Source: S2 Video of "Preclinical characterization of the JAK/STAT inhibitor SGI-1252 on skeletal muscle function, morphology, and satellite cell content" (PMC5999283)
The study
The authors give SGI-1252, an oral small-molecule inhibitor of JAK1 and JAK2, to healthy mice for 8 weeks and examine their calf muscles. They also treat cultured human primary myoblasts (CD56-sorted cells from a thigh muscle biopsy of a healthy 32-year-old man) to study proliferation and myogenic differentiation.

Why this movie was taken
It is the drug-treated half of a pair of long time-lapse recordings; the other is a vehicle control. The myoblasts are kept with 500 nM SGI-1252 in growth and then differentiation medium, in a culture experiment described as 12 days long. A CytoSMART system took an image every 15 min, and its software measured plate coverage. Single panel, greyscale transmitted light, no fluorescent marker. No clock or scale bar is visible in the frames supplied; the moment of the medium change is not marked. The file holds fewer distinct images than 12 days at 15 min would give, so the real time per frame is uncertain.

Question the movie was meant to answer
How do the number, shape, arrangement and plate coverage of the myoblasts change over time with the drug present?

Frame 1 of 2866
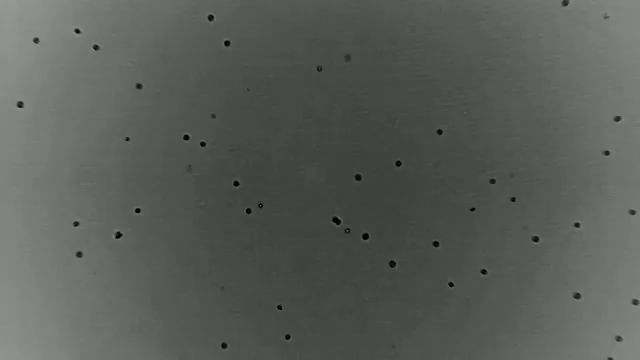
These are human myoblasts, the dividing progeny of muscle satellite cells, selected for the adhesion molecule CD56 (NCAM). In growth medium such cells normally grip the plate through integrins, spread into spindles, crawl and divide. When mitogens are withdrawn they leave the cell cycle, switch on myogenin, align and fuse into multinucleated myotubes. Cytokines and growth factors such as IL-6 and LIF act on both stages through JAK kinases and STATs. In other myoblast studies, JAK1 with STAT1/STAT3 favours proliferation and holds back premature differentiation, whereas JAK2 with STAT2/STAT3 supports differentiation. SGI-1252 blocks both kinases, so its net effect is hard to predict; population growth, elongation, alignment and fusion will be the readouts, to be judged against the vehicle movie.

At this moment the cells look freshly seeded and not yet spread. Roughly 40 compact, round bodies lie scattered over bare plate, with no processes or flattened edges, as expected of cells whose cytoskeleton is still rounded after detachment. Most are single; a few touching pairs could be cells that settled together or recent divisions, which one frame cannot separate. The fainter, blurred bodies are probably still settling, and the smallest may be debris or dead cells. Rounding alone does not show drug toxicity; whether they attach will tell.

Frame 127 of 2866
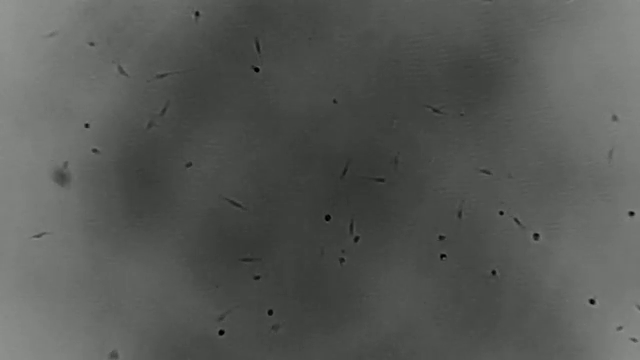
The myoblasts are attaching, spreading and polarising, so JAK1/2 inhibition does not prevent these steps. A few cells first flatten and put out short, irregular processes. Later, roughly half of the 40 or so cells are slender spindles, and several have changed position, so they are crawling. Underneath, integrin adhesions probably anchor actin-driven protrusions, before actomyosin and microtubules stretch each cell along one axis.

The response is unsynchronised: many cells are still compact, and a few round ones have hardly moved since the start. Those may be slow to spread, weakly attached or dead; some rounded cells could be in mitosis, but I cannot follow a clear division. Cell number has not obviously risen, consistent with a lag after seeding, though a drug effect on proliferation remains possible. Spindles point in different directions with open plate between most of them, so this elongation is single-cell polarity, not myotube formation. The drifting shadows, probably condensation, could distort coverage readings.

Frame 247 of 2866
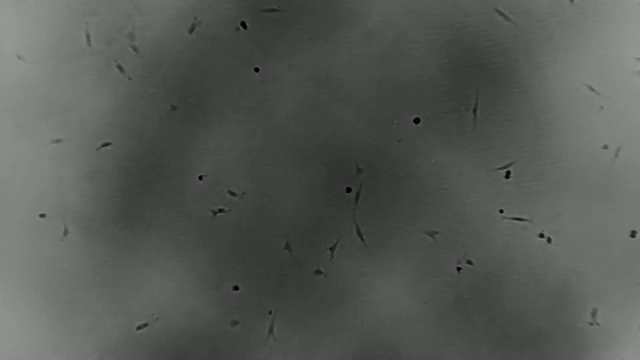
The myoblasts have moved from settling into active crawling, and a few have probably begun to divide, so SGI-1252 at this dose has not stopped motility. One elongated cell travels across open plate and then turns its long axis by about a right angle, as expected when the actin-rich front is re-established in a new direction.

The best evidence for cell-cycle entry is a spindle that is replaced by a dark, round body, probably mitotic rounding. Another round cell flattens into an oval and is followed by two adjacent bodies, and tight doublets appear elsewhere. These fit daughter pairs, although chance contacts remain possible at this spacing. The flattening shows that not all persistently compact cells were dead, but a few have stayed round and nearly fixed, too long for ordinary mitosis.

Total number has risen little, if at all. Contacts are brief or end-to-end, with no shared alignment, so fusion is not evident.

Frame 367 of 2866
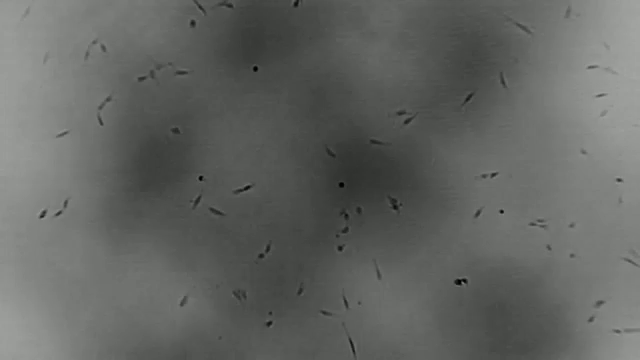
The myoblasts have entered active proliferation, so 500 nM SGI-1252 has not blocked the cell cycle. On the right, three long spindles each give way to a dark, rounded cell or directly to two compact bodies, which then separate and elongate. This is mitotic rounding, division and respreading: the cell loosens its adhesions, and the daughters rebuild them afterwards. The field now holds roughly 70 or more bodies, up from about 45, and many are short spindles, as expected of recent daughters.

A tight doublet seen earlier also separated into two crawling cells, supporting its reading as a daughter pair. Two small round bodies remain fixed, and are probably dead cells or debris.

Serum growth factors probably still drive division through ERK and PI3K–AKT despite JAK1/2 inhibition, but slowing can be judged only against the vehicle movie. The new clusters and end-to-end pairs largely reflect shared ancestry; plate remains open, and neither broad alignment nor fusion is evident.

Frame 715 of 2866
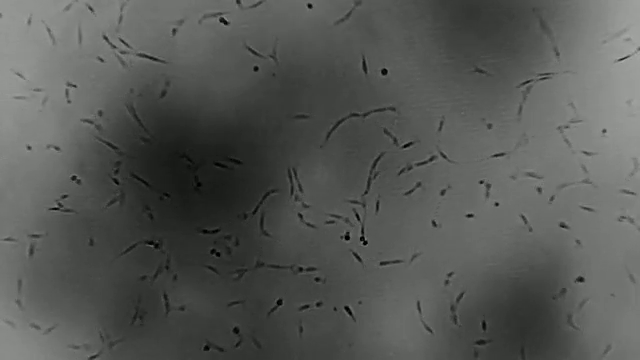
The myoblast population is expanding steadily with SGI-1252 present. Bodies in view rise from roughly 70 to about 200, about one and a half doublings. Dark round singles and tight pairs keep appearing at new places instead of persisting where they were, which fits successive, unsynchronised mitoses. Almost empty plate on the left now holds dozens of spindles, probably filled by both division and inward crawling. Without the control, I cannot say whether this pace is slowed.

Many cells are now longer and touch end to end, forming curved chains such as the arc near the centre. Cadherins and NCAM probably help neighbours adhere, while a crawling cell tends to follow the one ahead; shared ancestry may contribute. The chains look like early myotubes, but separate bodies remain visible within them and their arrangement changes over the interval, so they are better read as transient streams. Order is local only, and much plate remains open. One round body near the top has stayed fixed throughout, supporting its reading as dead or debris.

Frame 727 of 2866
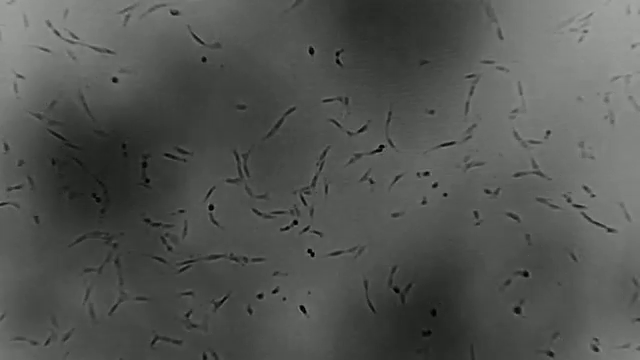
The myoblasts are still cycling, including those joined in chains, so JAK1/2 inhibition has not taken this population out of proliferation. Near the top, a dark round cell becomes two bodies. Just below centre, a spindle is replaced by a tight doublet, while two earlier doublets relax into short, separating spindles as daughters rebuild their adhesions. In a curved chain left of centre, the middle spindle rounds up between its neighbours, probably entering mitosis. A fused myotube's nuclei have normally left the cycle, so this cell is probably still a separate myoblast.

The central arc has come apart into separate cells, supporting the earlier reading of transient streams held by weak, reversible contacts.

Nearly all cells, even inert round ones, shift together and then stay put, so the plate was probably moved, perhaps during handling or a medium change; this is not collective migration. Total number is roughly unchanged, and the short interval says little about growth rate.

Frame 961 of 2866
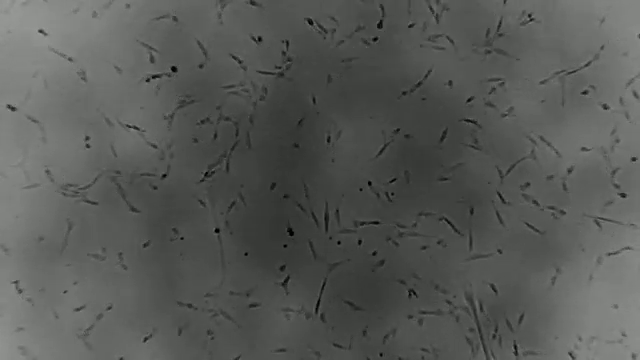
The myoblasts are still proliferating, but the cells followed so far have been lost from view. Early in the interval the whole arrangement is replaced at once, the shadows clear, and a streak appears at lower right that stays fixed afterwards. No crawling could do this, so the plate was probably handled and another area is now imaged, perhaps after a medium change; counts cannot be compared across that break.

Within the new area the population grows from scattered spindles, roughly 170 bodies, to about 300 by the end. Dark round cells and tight doublets appear at changing sites, so many cells remain in cycle; if mitogens have been withdrawn, exit is not yet evident.

On the left, loose spindles gather into a branching stream of distinct bodies, probably by guided crawling and weak adhesion, not fusion. The fixed streak, complete from its first appearance, is probably a scratch or fibre rather than a myotube. Small, dark, stationary bodies are probably dead cells or debris.

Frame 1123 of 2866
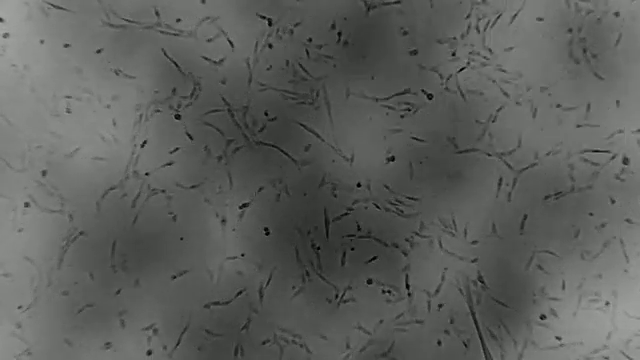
The myoblasts are still dividing and now interact often enough to form longer, branching streams, so proliferation continues with SGI-1252 present. Bodies in view rise from about 300 to about 400, though faint cells make this approximate. Right of centre, several dark round cells and tight pairs appear together, then give way to elongated cells. This fits a local cluster of mitoses followed by respreading, perhaps among related cells still loosely in step.

Nearby, spindles join end to end into a long arc; a side branch then attaches, and the arc shortens into a Y-shaped junction. Such remodelling, with distinct bodies still visible, favours crawling and reversible adhesion, probably through cadherins and NCAM, over fusion. Several spindles also lie parallel to the fixed streak for a time, probably contact guidance.

Neighbouring streams point in different directions and open plate remains, so broad alignment and a clear switch to differentiation are not evident.

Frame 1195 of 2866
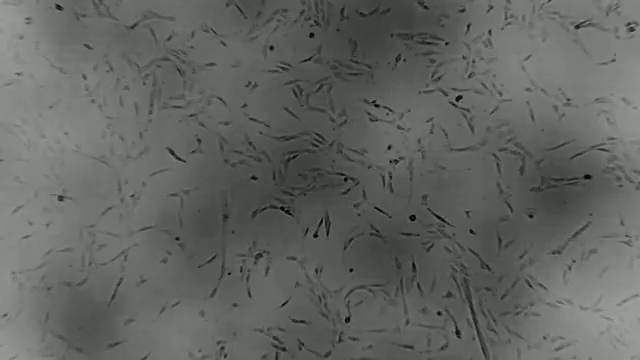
The myoblasts are still cycling and crowding one another more, and small groups now lie side by side. Bodies in view rise modestly, from about 400 to about 450. Left of centre, a compact doublet appears within a loose stream and is later replaced by spindles. Other dark round cells there also give way to elongated ones, so division continues within cell groups despite JAK1/2 inhibition.

Near the centre, spindles curve into an open ring that lasts a while, then breaks into short parallel groups. Elongated cells that collide probably slide into alignment, with cadherins and NCAM holding them only briefly. The earlier Y-shaped junction has also come apart, which again argues against fusion.

Spindles also gather beside the fixed streak, and another lies along a faint vertical line left of centre. That line and its dark spot do not move, so it is probably a plate feature guiding the cells, though a stationary elongated cell remains possible. Groups point in different directions, and neither broad alignment nor clear myotubes are evident.

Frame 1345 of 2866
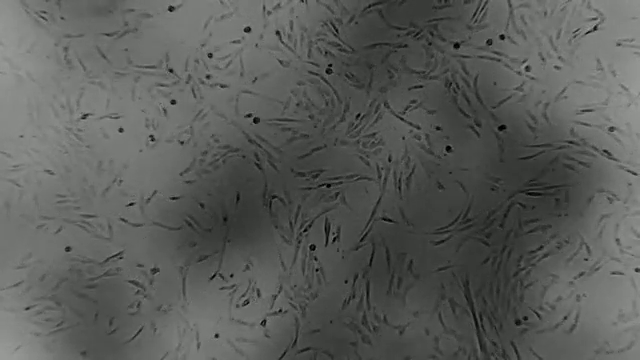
The myoblasts are still multiplying and now pack closely enough to align as groups, so SGI-1252 has blocked neither division nor this collective ordering. Bodies in view rise to about 550, with overlap making the count rough. On the right, a cluster of dark round cells and doublets appears and then gives way to spindles, as expected of mitosis and respreading. At least 20 dark round cells are scattered across the field at the end, mostly at new sites, so division probably continues, though some may be dying.

Above that cluster, short, disordered cells become longer and side by side, forming a curved parallel band. Beside the fixed streak, spindles build into a broader bundle. In other spindle-cell cultures, crowding alone produces such alignment, as colliding cells turn parallel and contacts limit turning; the streak probably adds guidance.

The bands point in different directions and still contain distinct cells. Alignment can precede fusion, but neither myotubes nor clear cell-cycle exit is evident.

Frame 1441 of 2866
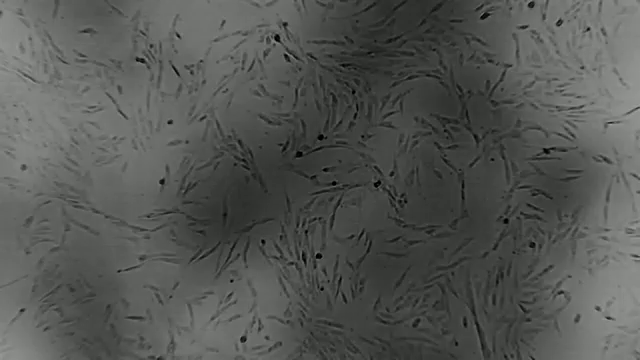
The myoblasts are still dividing, and their alignment is growing denser but remains fluid, so they behave as a crowded, motile population rather than a differentiating one. Bodies in view rise to perhaps 550–600, a rough count. Dark round cells and doublets keep appearing at new sites. At lower right, a round cell is followed by two bodies nearby, probably daughters, though I cannot link them with certainty.

In the same region, the curved band bends around an open patch and nearly closes into a ring, then opens and breaks into short parallel groups. This probably reflects spindles crawling along their neighbours' flanks and turning together, with mitotic rounding loosening contacts. A myotube should not come apart this way, which again argues against fusion there.

Near the top, spindles pack into a broader, roughly parallel sheet. Neighbouring domains still meet at angles, and open plate persists, so SGI-1252 has not prevented crowding-driven order, and mitogen withdrawal is not yet evident.

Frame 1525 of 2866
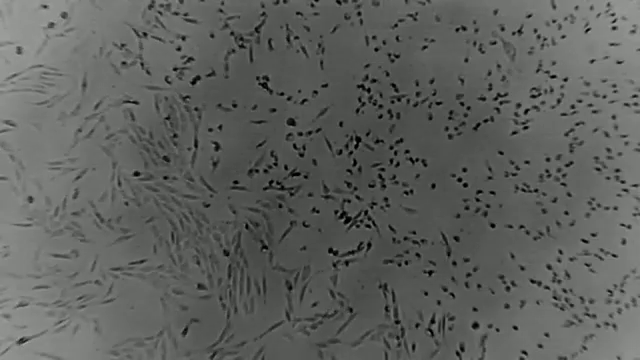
A large group of myoblasts collapses within view, while their neighbours to the left survive. The whole field first changes at once and the fixed streak vanishes, so the plate was probably handled and another area is now imaged; counts cannot be compared across this break. In the first images of the new area the centre and right still hold short spindles in arcs and rows. Within about 25 frames these shorten in place into several hundred compact, dark bodies, their typical length falling by about a quarter to a third on the centre-right, while the left-hand spindles keep their length.

Such synchronous contraction without washing away suggests acute injury at the time of handling. Since SGI-1252 should bathe the whole plate, the regional boundary points to local drying or osmotic stress, perhaps during a medium change, more than to drug toxicity alone; drug sensitisation cannot be excluded. Most far-right bodies then keep almost the same positions, too many and for too long to be mitotic rounding, so they are probably dead or badly injured.

The left-hand spindles stay aligned yet keep shifting, and occasional transient dark round cells there may be dividing. Along the lower boundary some shortened cells lengthen again almost in place, so part of the injury is probably reversible; other spindles crawl in. Myotubes are not evident.

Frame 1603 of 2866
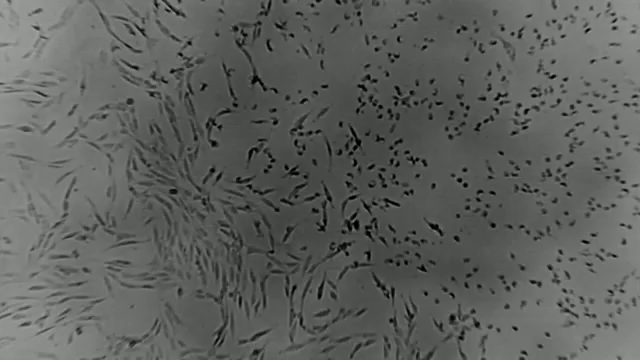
The surviving myoblasts are reoccupying the edge of the damaged zone, so SGI-1252 has not stopped a recovery response. Along the boundary, clumps and short rows of compact bodies loosen and rearrange, and dark spindles and branching chains take their place. The compact row near the centre gives way to a loose fan of elongated cells. Spindles crawling in from the sheet probably contribute, through actin-driven protrusion into free plate and by pushing dead bodies aside. Some dark spindles may instead be injured cells respreading; I cannot trace most of them individually.

Farther right, the compact bodies hardly move, which strengthens the reading that they are dead or irreversibly injured. The advance is therefore limited to a border strip.

Within the sheet, dark round cells come and go at new sites, consistent with continuing mitosis, while neighbours slide past one another and stay roughly parallel. Their bodies remain distinct, and the boundary chains keep changing shape, so neither fusion nor myotubes are evident.

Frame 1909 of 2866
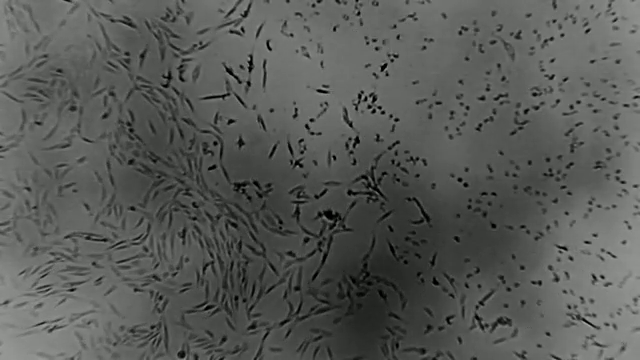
The surviving myoblasts keep pushing into the damaged zone, and they now seem to be clearing it as well as crossing it. Along the border, scattered compact bodies give way to open plate, individual spindles and dense clumps, one of which becomes a tight dark knot ahead of the sheet. Crawling cells probably pull or push loosely attached remains together; engulfment is possible but cannot be resolved here.

Invasion is patchy. Toward the lower right, branched, elongated cells enter and draw together with beaded compact bodies, which become packed into a hook-shaped row; once built, the row stays put while live cells move past. It is therefore made by this gathering and is not a relic of the original collapse. The far-right bodies barely move, which strengthens the reading of dead, firmly stuck cells there and argues against general respreading.

The sheet remains dense and aligned, with a few dark round cells at new sites, so some division probably continues with SGI-1252. One long, thin diagonal structure near the front soon disappears, so it was probably spindles joined end to end. Stable myotubes are not evident.

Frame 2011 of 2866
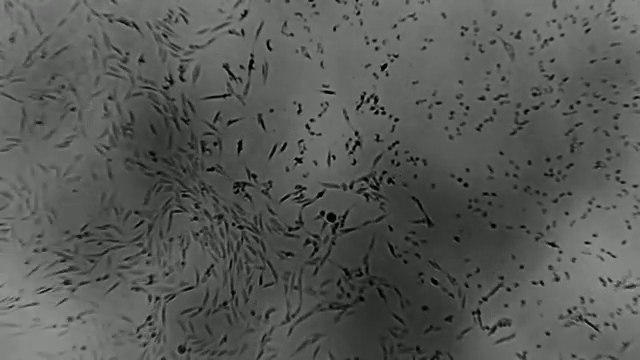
The surviving myoblasts have nearly stalled at the damaged zone, reorganising locally instead of advancing far. The clump ahead of the sheet first tightens from an irregular knot into a smooth, dark, nearly spherical body, then holds that form and position while spindles and strands attached around it rearrange. If it contains living cells, cadherin adhesion and actomyosin tension probably rounded it up, as in other cell aggregates; compacted dead cells are also possible. This does not resemble fusion into a myotube.

Nearby, a single spindle is joined by a parallel partner, which could be a daughter or a new arrival, since I see no rounding. The far-right bodies hardly move, again fitting dead, stuck cells. The hook-shaped row also holds its shape, but because live cells helped to assemble it, its stillness alone does not show that all its members are dead.

Within the sheet, spindles still slide and turn, keeping the curved alignment, but more slowly: about 30% of bodies are still in place after 50 frames, against roughly 10% soon after the injury. Convincing mitoses are scarce, and one dark round cell at the bottom edge persists throughout, so division may be slowing, through crowding, mitogen loss or the drug. A long strand beside the sphere is probably joined spindles, though an early myotube cannot be excluded.

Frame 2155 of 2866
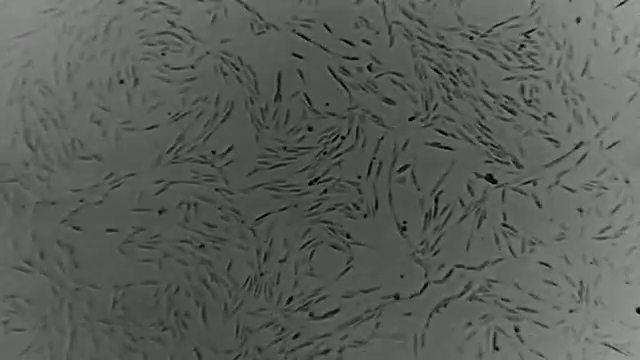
The myoblasts first continue their local reorganisation at the damaged zone, with little advance and the far-right bodies still fixed. The dark sphere keeps its rounded core for most of this time while smaller bodies press against it, then loosens into an oval, indented shape near the end. It is probably an aggregate held by adhesion and reshaped by live cells pulling on it, though loss of tension or decay of dead cells is possible. In the sheet, spindles keep shifting and a few dark round cells appear at new sites, either dividing or dying.

Then the whole arrangement is replaced at once, by way of an image with no cells, and the shadows clear, so the plate was probably handled and another area is now in view. Here several hundred spindles form swirling, locally parallel streams, without the field of compact dead bodies. Cells bathed in the same SGI-1252 are thus largely intact, strengthening local injury over general drug toxicity.

Dark round cells are sparse, but one frame cannot show whether division has slowed. Long, wavy strands at lower right could be early myotubes, though spindles joined end to end remain likelier until they prove stable.

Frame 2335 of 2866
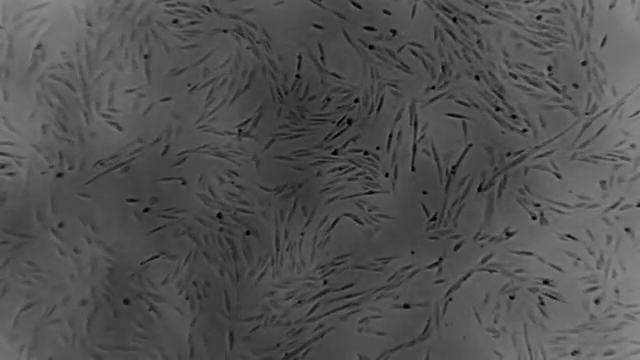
The myoblasts now give the first credible sign of fusion, while the wider population turns over less. At right, separate spindles below a dense parallel group are replaced early by a long, smooth strand. It spans several cell lengths and persists, later thickening or gaining parallel partners. If it is a young myotube, cadherin contact followed by membrane merging through myomaker and myomerger probably built it despite JAK1/2 inhibition; without nuclei or myosin staining, tightly apposed spindles remain possible.

At lower right, one of the wavy strands I suspected breaks into short separate cells, so it was probably a chain, while its neighbour lasts.

Elsewhere, streams and the central arc largely keep their arrangement apart from a whole-field shift, suggesting crowding or differentiation is slowing crawling. Dark round bodies become commoner late; several stay put without clear daughters, so many are probably dying rather than dividing. Mitogen withdrawal could explain this, but drug toxicity cannot be excluded.

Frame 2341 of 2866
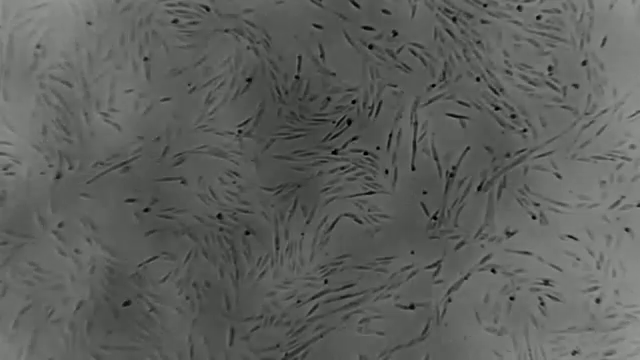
The myoblasts barely rearrange over this short interval, but a few probably still enter mitosis, so cell-cycle exit is incomplete with SGI-1252 present. At lower left, a compact round cell lengthens into a dark, slightly two-lobed body. This fits anaphase or early cytokinesis, when the spindle elongates and an actomyosin ring begins to pinch the cell, although two separate daughters are not yet visible and a dying cell could also change shape. A new dark round cell appears among the upper-left spindles, either entering mitosis or detaching. My earlier emphasis on death should therefore be softened, though most of the other dark bodies stay put.

The streams keep their arrangement, as do the long strand at right and a straight, smooth one at left. Their persistence is compatible with young myotubes, but six frames are too few to exclude tightly joined spindles. The brightening at left is a drifting shadow and does not indicate cell loss.

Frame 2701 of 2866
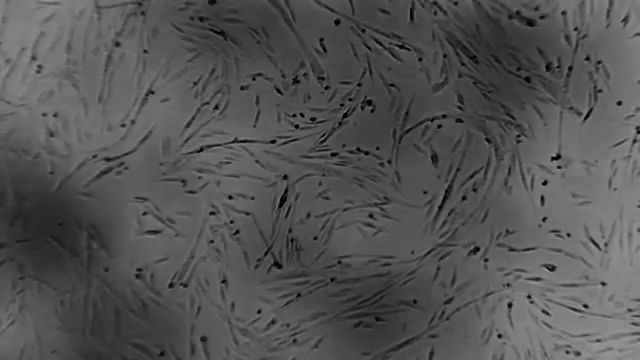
The myoblasts are probably moving into differentiation: more long, smooth strands form and several hold, so JAK1/2 inhibition does not appear to abolish fusion. A broad ribbon at the top edge and a long central strand persist through the later part of the interval, the best myotube candidates so far. Longer strands appear late at the lower right and in the arc right of centre. Cadherin contact followed by membrane fusion is likely, but nuclei are not resolved.

Not every strand survives. The long strand at right, my earlier candidate, swings, thins and gathers into a dark, beaded clump, which then breaks into separate bodies. It probably lost anchorage under tension and collapsed or died. At left, the straight strand shortens into a small bundle and a branched strand later comes apart, so both were probably chains.

Dark round bodies increase around widening gaps, and at least one stays fixed throughout, favouring death or detachment over division. Mitogen withdrawal, culture age or drug could contribute.

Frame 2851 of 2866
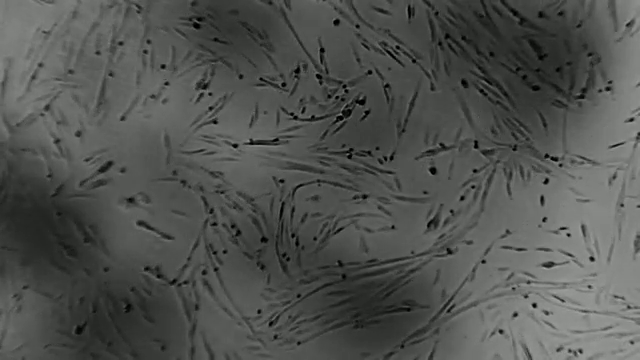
The culture is remodelling under tension: some elongated structures hold or lengthen while others tighten and fail, so fusion remains likely but unproven with SGI-1252 present. The arc right of centre straightens into a long, taut strand reaching toward the beaded clump, then gives way to shorter pieces and dark bodies. The central strand similarly shrinks to a short, dark rod, and the top ribbon thins, so two of my best myotube candidates were less stable than I thought. Actomyosin tension probably exceeded their grip on the plate or neighbours; young myotubes can retract this way, but so can chains of spindles.

Below centre, cells join a denser bundle of long, parallel strands. At lower right, a new diagonal strand forms early and then persists, making it a better candidate for a young myotube, although nuclei remain unresolved.

Several dark bodies at right barely move, consistent with death, and gaps persist. Clear divisions are not evident. Mitogen withdrawal, culture age or drug could explain this mixture of differentiation and loss; the vehicle movie is needed to separate them.

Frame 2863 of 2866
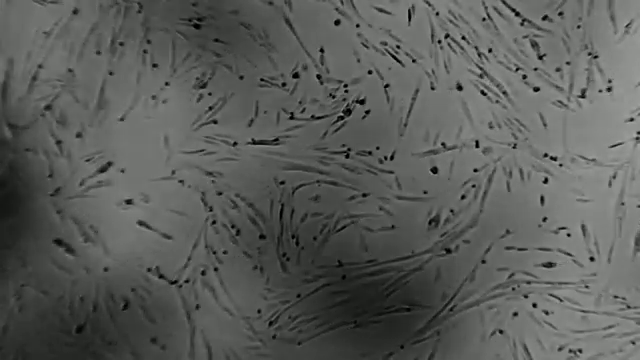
The culture is now nearly static, so crawling and remodelling are slow at the end of the recording with SGI-1252 present. The parallel bundle below centre and the diagonal strand at lower right both hold, which keeps them plausible young myotubes, but this interval is too short to exclude tightly joined spindles, and nuclei remain unresolved.

Small changes continue at contacts under tension. Where strands converge right of centre, a dark, wedge-shaped cell gives way early to a pale, rounded patch that then persists. It probably lost its grip as actomyosin pulled on it, or lysed; a lighting change as the shadow drifts off could contribute. Near the top centre, a narrow body is replaced by a dark round one, either detaching or entering mitosis, and no daughters are seen.

Most other dark bodies stay put, again favouring death. Elongation and alignment therefore occurred despite JAK1/2 inhibition, but fusion remains unproven, and its extent needs nuclear or myosin staining and the vehicle movie.

